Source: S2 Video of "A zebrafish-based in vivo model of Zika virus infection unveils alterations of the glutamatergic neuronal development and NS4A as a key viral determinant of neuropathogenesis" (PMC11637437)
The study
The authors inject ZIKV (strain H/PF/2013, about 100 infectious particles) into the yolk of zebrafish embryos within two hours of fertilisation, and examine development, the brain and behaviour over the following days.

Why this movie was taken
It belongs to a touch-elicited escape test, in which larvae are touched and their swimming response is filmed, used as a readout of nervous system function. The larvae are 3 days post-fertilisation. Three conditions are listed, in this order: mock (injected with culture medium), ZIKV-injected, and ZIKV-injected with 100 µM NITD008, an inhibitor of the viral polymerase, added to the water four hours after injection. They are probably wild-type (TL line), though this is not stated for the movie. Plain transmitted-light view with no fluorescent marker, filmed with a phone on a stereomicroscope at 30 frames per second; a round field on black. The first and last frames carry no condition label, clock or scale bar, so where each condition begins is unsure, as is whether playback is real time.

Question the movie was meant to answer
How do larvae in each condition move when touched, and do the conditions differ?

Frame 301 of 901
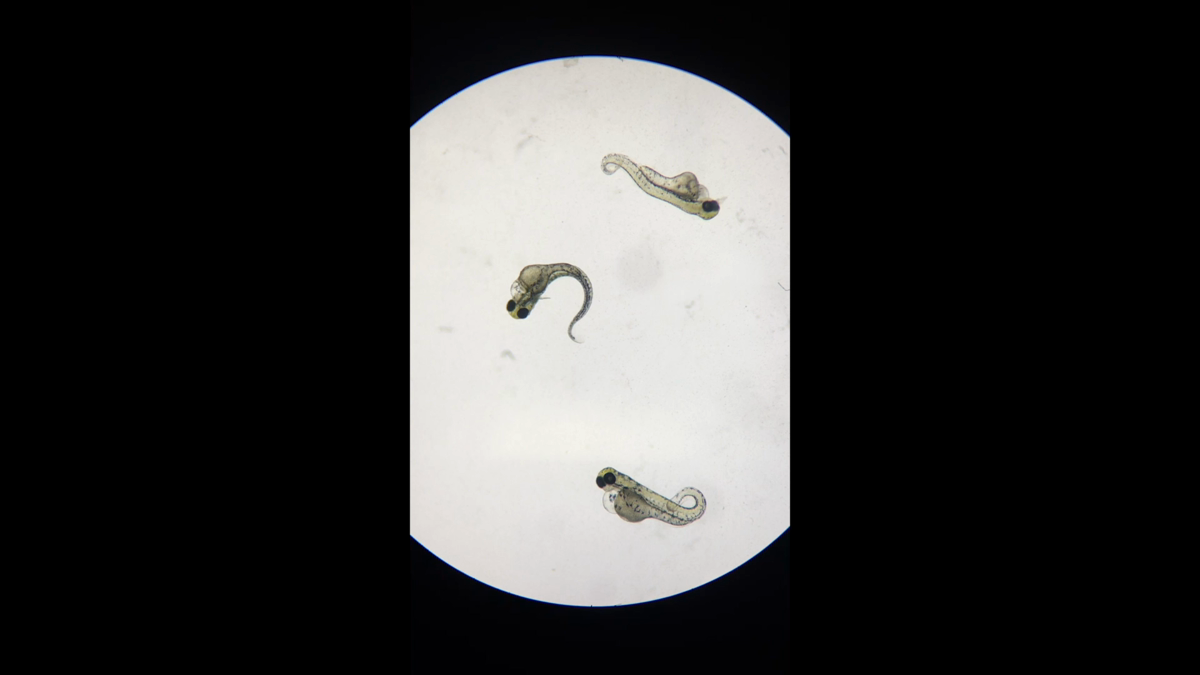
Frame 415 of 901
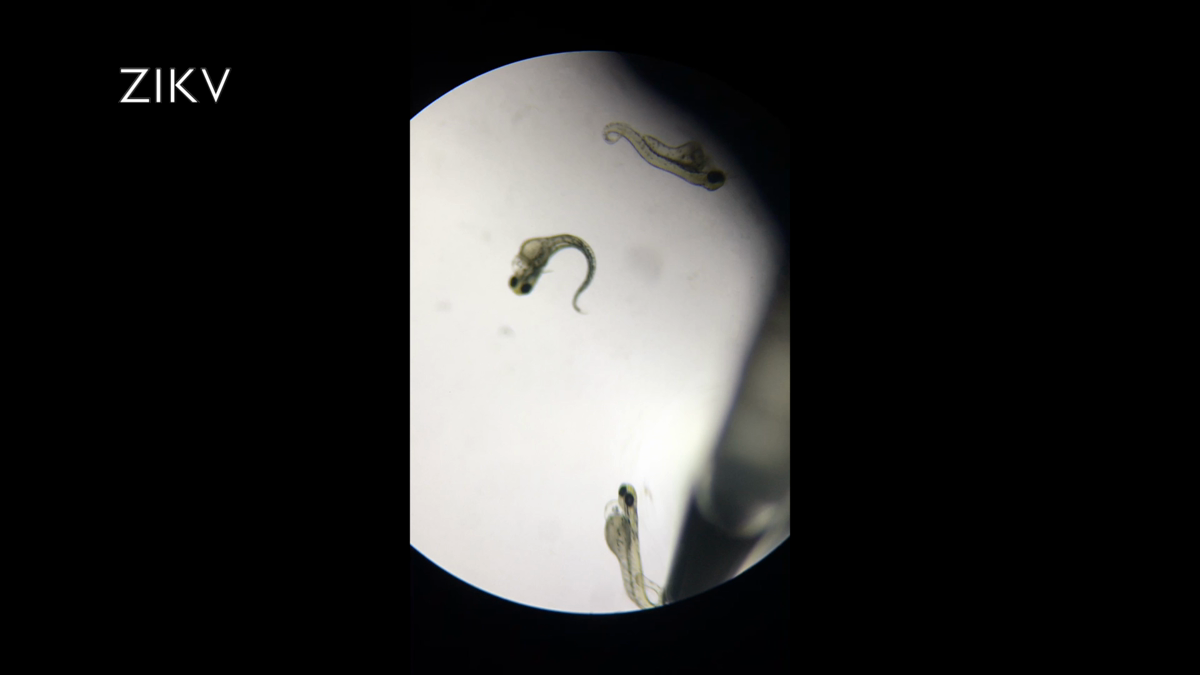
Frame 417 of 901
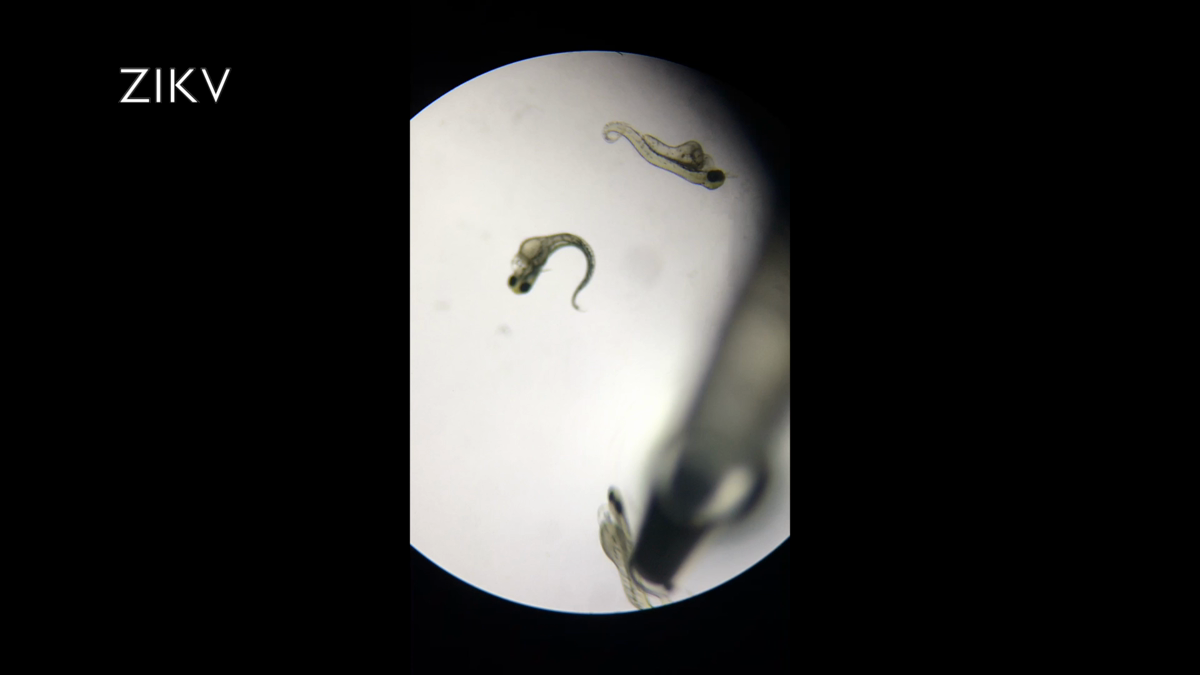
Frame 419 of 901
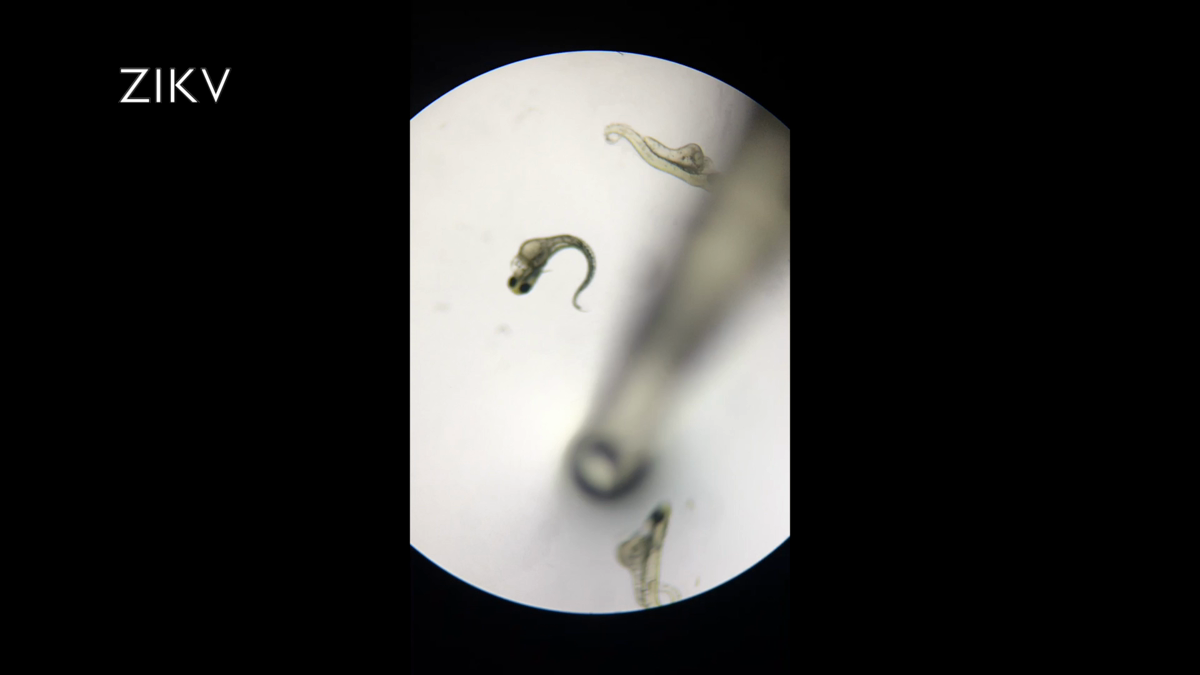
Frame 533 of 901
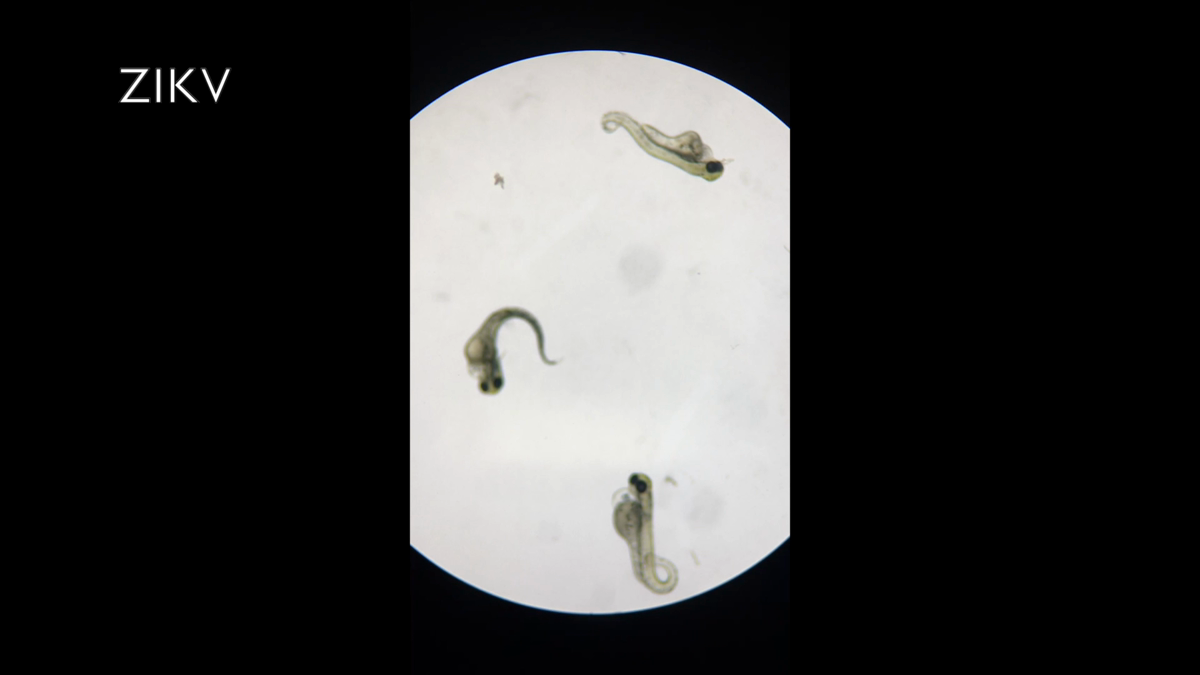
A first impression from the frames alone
All infected tails curl toward the back, the opposite of the usual cilia-defect curl. Seen: in each larva the yolk lies on the outside of the curve or opposite the hook, so the bend is dorsal. It holds through rest and pushing. Established: loss of motile cilia or cerebrospinal fluid flow in zebrafish usually gives a ventral, tail-down curl, whereas excess urotensin-peptide signalling can curl the tail up. Inference: a shared direction in three animals suggests a biased axial signal or unequal dorsal and ventral muscle or notochord growth, rather than random toxicity. Sustained dorsal muscle contraction is a further possibility. Three animals, possibly chosen for display, cannot establish this.

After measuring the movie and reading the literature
Infected tails curl, but not always backward
Two of the three Zika-injected fish larvae in this movie have tails hooked toward the back, but the third is seen obliquely and at least one of the two infected larvae in a companion movie curls strongly toward the belly, so backward curling is not a rule.

What is missing comes first. No whole clutch was scored, and nothing in these movies measures cilia, urotensin signals, notochord or muscle. The cause of the bends is untested; what follows concerns their direction.

Zika-injected larvae at three days are strongly bent. The first reader saw all three in the touch-test movie curl toward the back, and contrasted this with the belly-ward curl of fish lacking motile cilia. Two of three are confirmed. In the top larva the trunk bends slightly toward the belly and the tail then hooks 228 degrees toward the back; in the bottom larva the tail loops 217 degrees toward the back. The middle larva faces the camera obliquely. Its main bend points away from the yolk, but its tail tip turns the other way, and a sideways bend cannot be excluded. Shapes are similar at the start and end of the clip, though pushing, defocus and the field edge disturb the measure in between. This suggests built-in form rather than contraction.

The same measure was then applied to the two-day movie. One infected larva kinks toward the back (-73 and -72 degrees in two poses) and another curls round its yolk (+268 and +270 in two frames). A mock and a drug-treated larva are nearly straight (+26 and +12). Over both movies, three of four scorable infected larvae bend toward the back and one toward the belly. That tally does not exclude a bias, but it breaks the rule. Figure 1C, at three days, shows clear belly-ward curls in two of six infected larvae and a bend the other way in another. The scoring chart also includes both directions, without naming treatment. The larvae were hand-traced once and not blind.

The best reading is variable bending in damaged larvae, with few animals on display (about 70%). A real backward bias in this clutch or at this age keeps about 20%. A specific urotensin cause has no evidence here. Nor would a backward curl rule out a cilia-linked gene: pkd2 mutants curve dorsally, while motile-cilia mutants curl down.

The paper already reports curved and shorter tails and speculates on a ciliopathy through NS5. Its behaviour figure shows swimming only. Direction is not scored in anything I saw; Figs 2, 5 and S5 were not viewed. What remains is modest: since larvae bend both ways, curvature alone is weak evidence for a motile-cilia defect in this model. A blind direction count in whole clutches would settle it. The finding is ordinary for this model and scores low.

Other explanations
1. Real dorsal bias in this clutch or stage, of any cause: about 20%. For: 2 of 2 scorable in S2, 3 of 4 over the movies. Against: ventral curls in S1 larva B and in Fig 1C at 3 dpf. Excess urotensin as its cause is untested, about 3%.
2. Cilia/CSF-flow defect, the authors' suggestion: about 10% as a contributor; untested. For: ventral curls exist. Against: mixed direction. A dorsal curl alone does not exclude a cilia-linked gene, as pkd2 mutants have dorsal tail curvature.
3. Sustained dorsal muscle contraction: about 3%. Against: similar shape across the clip. No blocker test.
4. Projection artefact: unlikely for top and bottom larvae in S2 (near-side views); about even for the middle one.
5. General injection or toxicity damage: not excluded. Mock larvae in Fig 1D include mild and severe cases; my text search for an inactivated-virus control found none.
Causes 2, 3 and 5 can coexist with the main explanation, so the figures do not sum.

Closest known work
PMC11637437 (source, opened): nearest; same experiment, reports curved tails and invokes ciliopathy, shows both directions. Left as new: only that direction is unscored and mixed.
PMC9100881 (opened at passages): ZIKV yolk injection in zebrafish, gross morphological change and locomotor change; curl direction not reported in the passages seen.
PMC6952374 (opened at passages): pkd2 mutants with dorsal tail curvature as the readout; genetic, no virus.
PMC9836392 (opened at passages): motile-cilia mutants are "curly tail down"; urotensin peptides control spine shape; no virus.
PMC7240301 (search abstract only): sspo mutants and impaired cilia motility give curved bodies, linked to loss of urp expression; no virus.

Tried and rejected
First crops misplaced, redone. Automatic masks cannot sign a curl that overlaps itself, so hand centrelines were used for direction and masks only for shape constancy. The earlier by-eye statements that S1 larva A is dorsal and controls are straight were then measured. S3 was opened but has no virus-injected larvae. A urotensin or muscle-contraction cause was not tested and is not adopted.

